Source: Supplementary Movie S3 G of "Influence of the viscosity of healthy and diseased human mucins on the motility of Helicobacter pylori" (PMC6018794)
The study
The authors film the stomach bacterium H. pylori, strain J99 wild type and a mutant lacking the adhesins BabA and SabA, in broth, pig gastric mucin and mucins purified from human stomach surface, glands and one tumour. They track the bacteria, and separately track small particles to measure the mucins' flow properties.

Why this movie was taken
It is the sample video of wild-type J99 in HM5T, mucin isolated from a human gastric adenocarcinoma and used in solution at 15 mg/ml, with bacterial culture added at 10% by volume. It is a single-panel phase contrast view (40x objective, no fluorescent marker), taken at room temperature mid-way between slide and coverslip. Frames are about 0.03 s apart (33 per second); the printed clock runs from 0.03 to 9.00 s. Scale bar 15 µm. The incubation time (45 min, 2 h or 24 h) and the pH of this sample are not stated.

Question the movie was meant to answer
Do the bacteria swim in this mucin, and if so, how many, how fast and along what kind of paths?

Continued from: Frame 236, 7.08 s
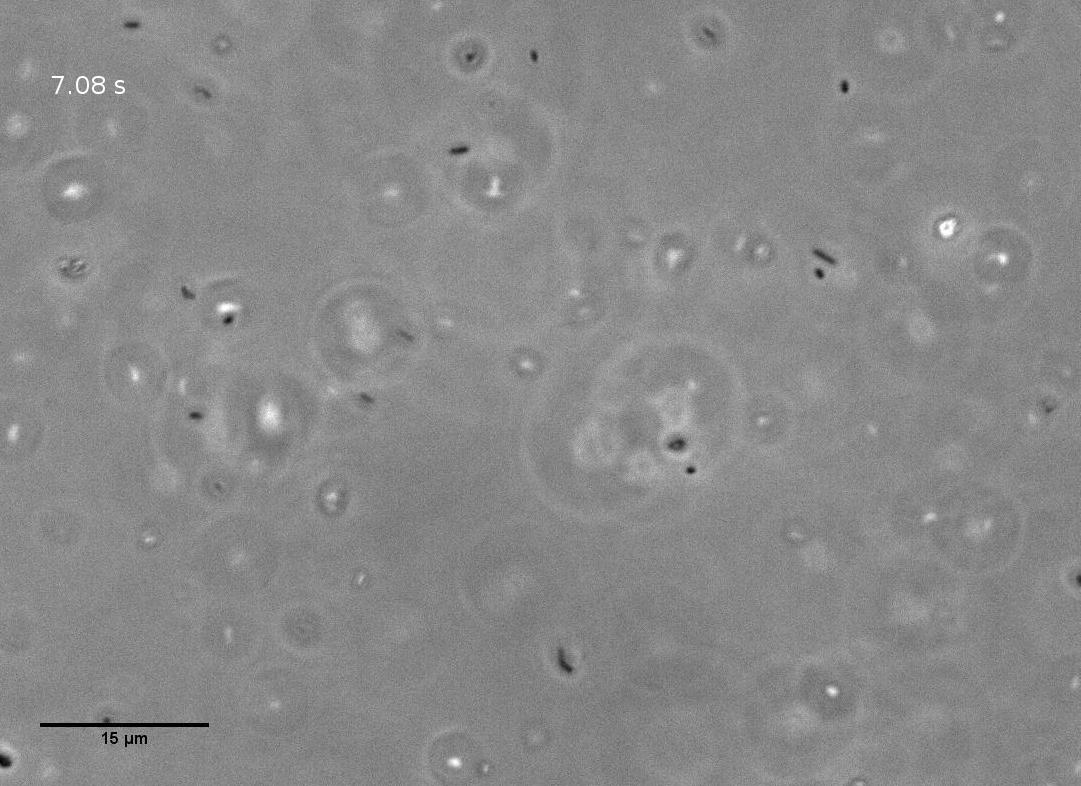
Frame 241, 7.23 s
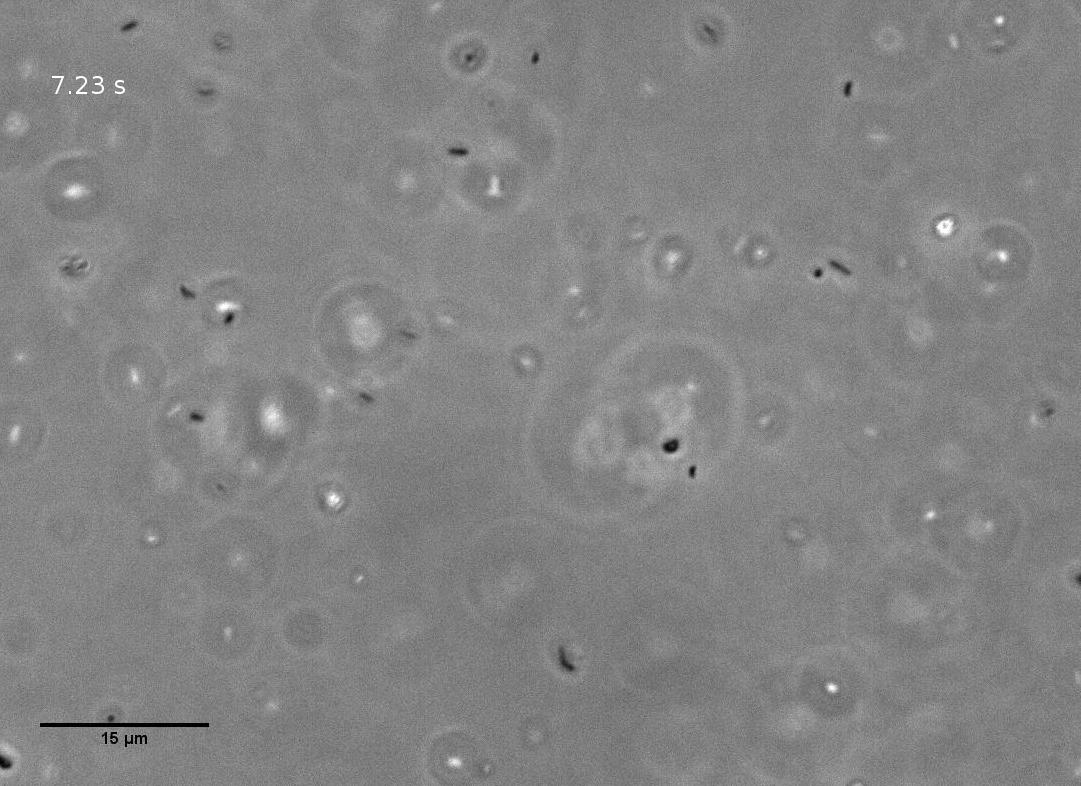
One *H. pylori* cell ends its backward leg and comes to rest. The upper-right swimmer, about 1.7 µm back along its path since it turned, slows to a stop by about 7.2 s. Its second reversal has thus again led into rest, as if its flagella disengage between runs. In other work the bundle can come apart between forward and reverse runs (PMC10058440), but the flagella are not resolved here.

The near-central cell keeps switching between compact and elongated outlines and drifts about 0.6 µm (4 µm/s), too quick a change for thermal turning. Another cell, left of and below the centre, stays within about 0.3 µm while its image brightens. It has flickered between brighter and dimmer repeatedly before, so this is probably tilting or spinning near one depth rather than a run through depth.

The rod above the centre advances about 1.7 µm (11 µm/s) and clears its neighbour, which stays put and turns end-on, so no capture occurred. The defocused swimmer from the left-hand group continues at about 11 µm/s, somewhat slower than before, and the small bright cell on the left at about 15. Most others only pivot.

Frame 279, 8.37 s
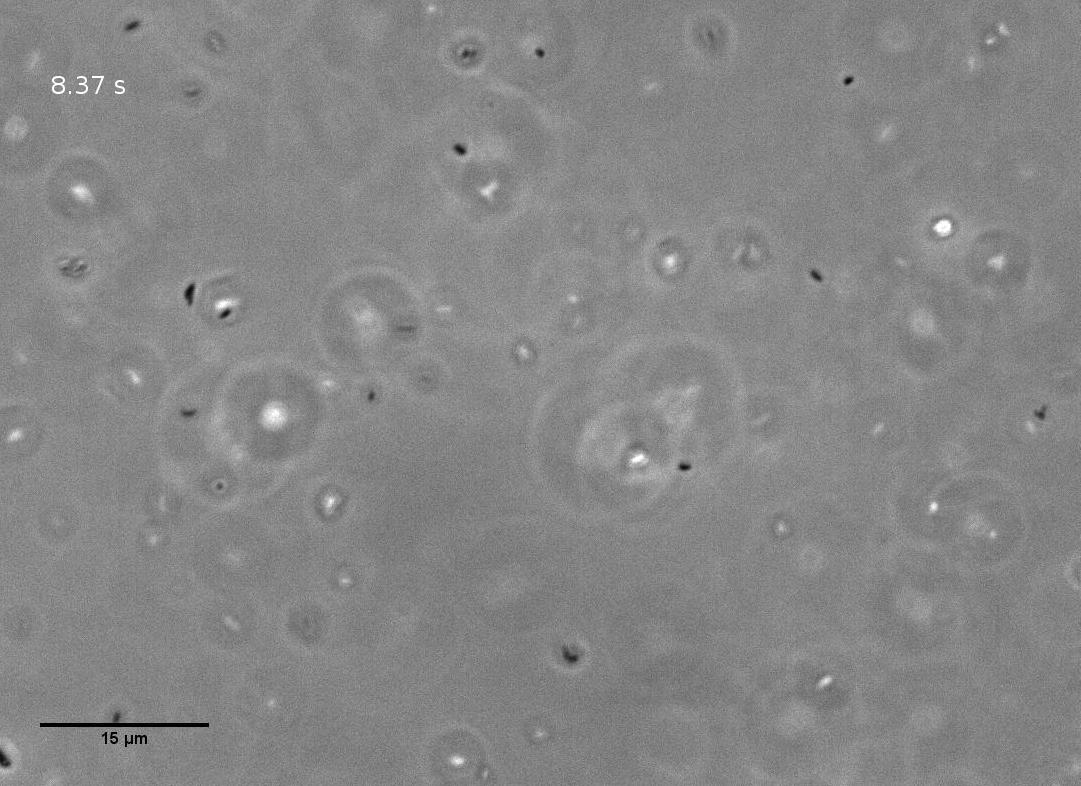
A third pattern of stop and restart appears, and it links the rocking of *H. pylori* bodies to thrust. The small bright cell on the left runs at about 15 µm/s until about 7.5 s, shifts back by roughly 0.5 µm and rests for about 0.4 s. Its outline, which changed from frame to frame while running, stays almost steady during the rest. At about 7.92 s the body swings abruptly and it runs again at 12 µm/s on a heading turned by roughly 25°. Body rotation stopping and restarting with travel is what a pause of the flagellar drive would produce. The upper-right cell also rests throughout, shifting under 1 µm.

The near-central cell swims through the focal plane, which strengthens the case that its motor drives it mainly in depth. It drifts about 3 µm sideways (3 µm/s) and flips from dark to bright between 7.62 and 7.80 s, while its close neighbour shifts under 1 µm. Having gone from bright to dark earlier, it has probably entered focus on one side and left on the other.

The rod above the centre leaves its neighbour at about 10 µm/s and fades from focus. The defocused swimmer from the left-hand group covers about 16 µm (14 µm/s) toward the top, apparently without reversing. Most others only pivot.

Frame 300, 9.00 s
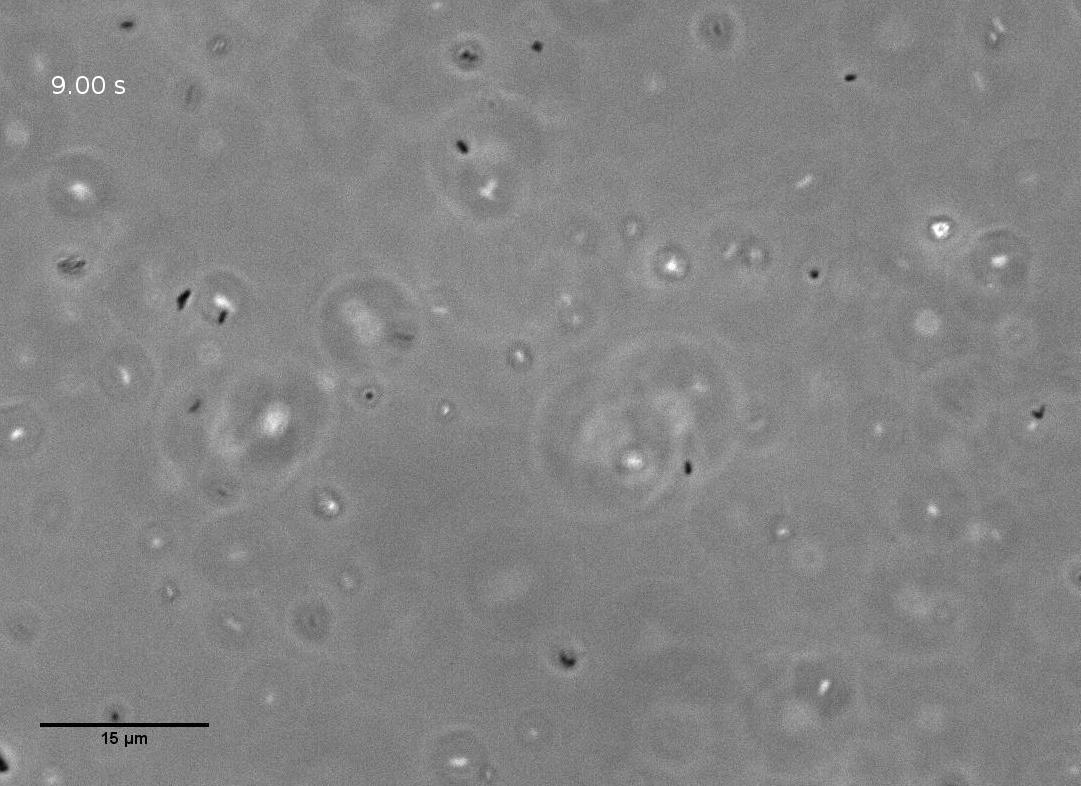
At least three *H. pylori* cells are swimming as the movie ends, and one of them has just left another pause. At upper right, the cell that backed up and then rested for a little over a second resumes at about 8.4 s and runs about 8 µm almost straight (13 µm/s), its third run in the movie. At lower left, the cell that restarted earlier covers about 8 µm (12 to 13 µm/s) past a small cell that stays put.

Left of centre, a third cell starts as a faint ring, sharpens into a dark body by 8.79 s and turns bright by 8.91 s. It moves only about 3.6 µm sideways (6 µm/s) beside a nearly stationary neighbour, so part of its thrust is probably vertical. None reverses in this interval.

Non-swimmers still turn in place, including a dark rod near the centre that turns by close to 90°.

Overall, a minority swim at roughly 5 to 20 µm/s on mostly straight or gently curved paths, some broken by short reversals and pauses. This mucin therefore permits both propulsion and the normal run-reverse pattern, but whether BabA or SabA holds any of the others needs the adhesin mutant.

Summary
*H. pylori* swims by turning polar flagella with proton-driven motors while its body counter-rotates. The flagella are unresolved here, but swimmers' bodies rock quickly (1.98 s), and one stops rocking when it stops travelling (7.5 to 7.9 s). From 0.27 s a minority of wild-type cells run through the tumour mucin on divergent headings, which excludes flow. One nearly stationary cell starts at about 1.2 s and holds 16 to 20 µm/s for about a second; another at lower left resumes at about 3.4 s and reaches 18 µm/s. Moderate swimmers sustain 7 to 12 µm/s, and several cross focal planes (3.60, 8.37, 9.00 s). Swimmers pass close neighbours without lasting capture (0.87, 2.25, 5.13, 7.23 s).

Some runs end in a short backward leg and a rest. One cell reverses at 1.14 s; one at upper right reverses at about 4.6 and 6.95 s, rests more than a second each time and runs again; one edges back near 5.3 s and leaves on a heading turned by 60 to 70°; another probably turns back at about 2.7 s. Most cells keep recognisable positions from 0.03 to 9.00 s while turning end-on or side-on, much as idle cells diffusing freely would.

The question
The movie answers this partly. It clearly shows that some bacteria swim in this mucin: compare positions at 0.27, 1.86, 4.74, 5.97 and 9.00 s. Apparent speeds run from about 5 to 20 µm/s, commonly 7 to 14, with slower sideways drift in cells probably moving through depth. Paths are mostly straight or gently curved, interrupted in several cells by reversals or pauses.

How many swim is less certain. Tracking finds very roughly a dozen directed movers at once, some probably double-counted, among many more non-swimmers; defocus, short tracks and depth travel prevent a reliable fraction. This clip alone cannot show whether tumour mucin slows swimmers, or whether BabA or SabA holds others; that needs matched populations in broth, other mucins and the mutant.

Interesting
1. Swimmers keep a run, reverse and pause cycle in tumour mucin. Forward runs of about 14 µm/s are followed by backward legs of about 4 to 9 µm/s lasting 0.2 to 0.3 s, then rests of up to about 1.3 s, and later runs can nearly keep the old heading (4.6 to 8.4 s). In other work *H. pylori* pushes faster than it pulls (PMC7834020), and its bundle can come apart between runs (PMC10058440). High confidence in two cells' reversals, lower in the cause of the rests. Test: image labelled flagella at high speed during a pause.

2. Non-swimmers show no clear sign of tethering. Over 1 s they diffuse at about 0.08 µm²/s, against about 0.10 for slow bodies measured the same way in the broth movie, and they rotate about as fast (roughly 11° against 8° in 0.06 s). Many may therefore simply be idle or paused cells in a fluid with modest drag. Moderate confidence: slow bodies were selected in both movies, and long or weak tethers could be missed. Test: compare motor-disabled wild-type and adhesin-mutant cells in this mucin.

3. Counting moving cells over a short window undercounts active ones. Resting cells restart at about 1.2, 3.4, 5.9, 7.9 and 8.4 s, and one nearly stationary cell swings its apparent axis by close to 90° in 0.03 s (7.08 s), then crosses focus (8.37 s). High confidence in the restarts, moderate in the depth swimming. Test: longer, three-dimensional tracking.

